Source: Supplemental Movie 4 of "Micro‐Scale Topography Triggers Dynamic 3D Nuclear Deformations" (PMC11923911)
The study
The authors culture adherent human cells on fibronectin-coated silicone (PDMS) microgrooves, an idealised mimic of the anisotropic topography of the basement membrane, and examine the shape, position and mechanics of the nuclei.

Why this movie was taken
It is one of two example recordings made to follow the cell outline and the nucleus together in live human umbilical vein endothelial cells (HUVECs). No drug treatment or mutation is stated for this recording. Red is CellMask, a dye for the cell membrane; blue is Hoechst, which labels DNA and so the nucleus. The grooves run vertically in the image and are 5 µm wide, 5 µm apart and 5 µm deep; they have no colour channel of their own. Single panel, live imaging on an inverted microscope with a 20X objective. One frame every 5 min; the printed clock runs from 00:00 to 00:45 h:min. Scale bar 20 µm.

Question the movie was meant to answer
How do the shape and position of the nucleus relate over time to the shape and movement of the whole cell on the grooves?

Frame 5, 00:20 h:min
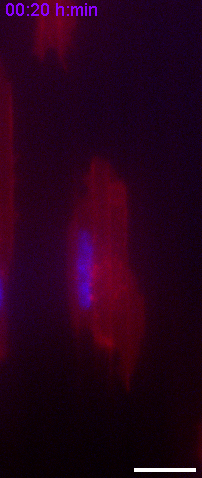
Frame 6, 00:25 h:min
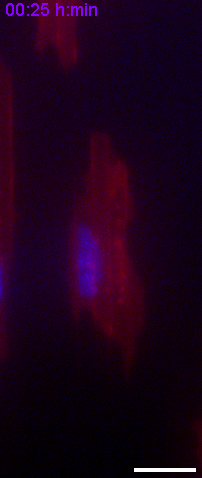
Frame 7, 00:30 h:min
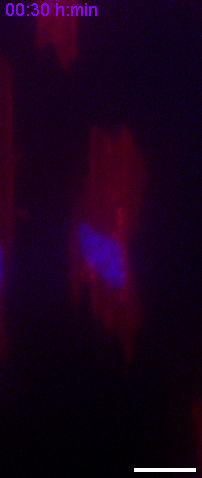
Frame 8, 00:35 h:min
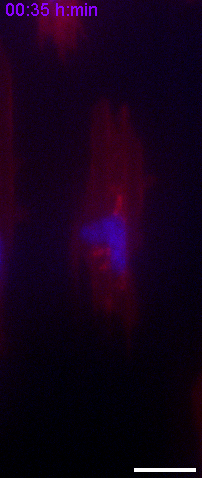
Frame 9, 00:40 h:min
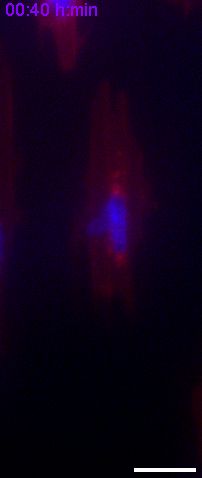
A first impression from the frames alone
The leading nuclear tip seems to be left behind as a side arm while a new leading pole grows out in the neighbouring groove. Frames: from 00:20 the front tip in the old groove barely moves lengthwise. The rear swings into the new groove at 00:30. At 00:35 the nucleus extends a fresh front along the new groove, so the old tip becomes a side arm near the front of the L. By 00:40 that arm joins near mid-body, and by 00:45 it is absorbed. The nucleus therefore does not simply turn and follow its old tip; its front-rear axis seems to be rebuilt by material flowing out of a shoulder. Inference: this needs chromatin and lamina to redistribute past a nearly fixed point, which differs from rigid rotation or sliding. The earlier notes describe the L but not this change of pole. The 5 min sampling and lack of depth leave room for a fast rotation between 00:30 and 00:35.

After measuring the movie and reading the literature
Nucleus changes grooves rear-first, leaving its front behind
In one filmed cell, the nucleus moved to the next groove with its rear crossing first, and its old front stayed put as a side arm while the part in the new groove slid past it and became the front.

The test that would settle which part of the nucleus became its new front, landmarks followed at short intervals in depth, cannot be run on this movie. What follows is outline evidence, clear in 1 of 4 measured groove changes.

The nucleus starts as a rod in one groove and ends as a rod in the groove to its right. Its front tip does not lead. The tip slows to a stop by 00:20-00:25 and stays within about 3 µm until 00:40, while the centroid advances about 15 µm. The rear reaches the new groove first: no Hoechst there at 00:25, and the rear tip inside it at 00:30. By 00:35 the upper end of that lobe is ahead of the old tip, now a side arm; by 00:45 the arm is gone. A neighbour's edge stays within 7 px to 00:30, so drift does not explain the stall up to then.

The offered explanation needs trimming. The new front does not mainly grow out of a shoulder: its end moves 73 px, but the lobe lengthens only 15 px because its rear moves 58 px. A lobe travels on and an arm is reeled in. Successive outlines fit a rigid body poorly at the deciding step (0.72 against 0.89-0.91 earlier), so the shape changes; but a turn of 159° fits as well as none, so a fast half turn is unlikely by continuity rather than excluded. Flow of chromatin or lamina, and anchorage of the tip, are untested.

The cell body probably leads. A protrusion appears on the right, and bright membrane spots move to the destination groove at 00:25, one frame before the nucleus. That count is partly contaminated by groove lines, and cause is inference.

Elsewhere the picture is mixed. In the Movie 2 myoblast the tip stalls from 02:00 to 03:00 and the rear crosses first, but the new lobe is only about 1.2 µm ahead when the arm is last seen, and a rigid body fits those steps well. Movie 3 shows it in 0 of 2 changes. Movie 1 was viewed but not scored.

The paper shows both nuclei in Fig. 3B and 3D and explains the lag and prior protrusion; the passages I read do not say which end crosses first. Its Fig. 3D time labels disagree with the movie clock, so rates are provisional. Drop-like passage round posts and shaping by moving cell boundaries are known; two closer path-choice papers could not be opened. This is a modest new case, clear in one cell.

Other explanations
1. Rigid turn of the old front into the new groove. Against: rigid fit is poor at 00:30-00:35, and the arm's end stays in the old-groove column. For: outline cannot exclude a near half turn within 5 min (159° fits as well as none), and the nucleus does tilt by about 30° in the step before. About 10%.

2. The old front bends over the ridge to become the new top, and the arm is fresh flank. For: no landmarks. Against: the tip would move about 11 µm sideways while an arm appears where it was. About 8%.

3. Projection or focus effect (arm is another depth of the nucleus). For: widefield 0.5 NA; summed Hoechst varies 133-185. Against: arm, ridge and new-groove parts are continuous, and the paper's confocal images show nuclei spanning two grooves. About 5%.

4. Stage drift. Against: neighbour edge stable to 00:30, and the other lobe of the same nucleus moves relative to the tip. Under 3%.

5. Specific anchoring of the tip (compatible with the main account). For: stall of about 20 min. Against: tip and rear slow together before the crossing. About 15%.

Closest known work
Nearest opened: PMC11923911 (source). Same cell and L shape, plus the myoblast. What is left as new: the order of parts (rear first), the arrested front, and its being overtaken by the new-groove lobe, clear in one cell.

PMC9376816 (opened by passages). Nuclei pass slender posts by deep local indentation with lobes, like a drop with surface tension; lamin A/C-null nuclei become entangled. Same: non-rigid passage by lobes. Differs: posts, no swap of leading pole.

PMC8730821 (opened by passages). Review: nuclear surfaces follow nearby moving cell boundaries with little elastic storage. A sufficient mechanism in kind. Differs: no groove switching.

PMC12757058, PMC12024656 (opened by passages). Cells choosing among branches; no nuclear pole exchange in the passages returned. Both cite Kroll 2023 on nucleokinesis in path choice, and the first also Renkawitz 2019. I tried both (PMC10711653, PMC7217284); neither was available. They are untested leads and the likeliest place for a closer precedent.

PMC6627020, PMC11338266 (abstract openings only). Nuclear deformation in pores or channels.

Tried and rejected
- Rigid registration of outlines: shows reshaping in this cell, but is blind to half turns, and Movie 2's steps fit a rigid body well.
- Drift from neighbours: usable to 00:30 only.
- Whole-cell outline at 00:40-00:45: the leading edge hit my crop limit (y 90), so front speed there is not used.
- Spot histogram: partly contaminated by red groove lines.
- Chromatin texture as landmark: not attempted; images looked too noisy at 20X.
- Movie 3 as a repeat: neither groove change shows it.
- Movie 1: viewed, not measured.
- Closest path-choice papers not open; a further search gave nothing relevant.

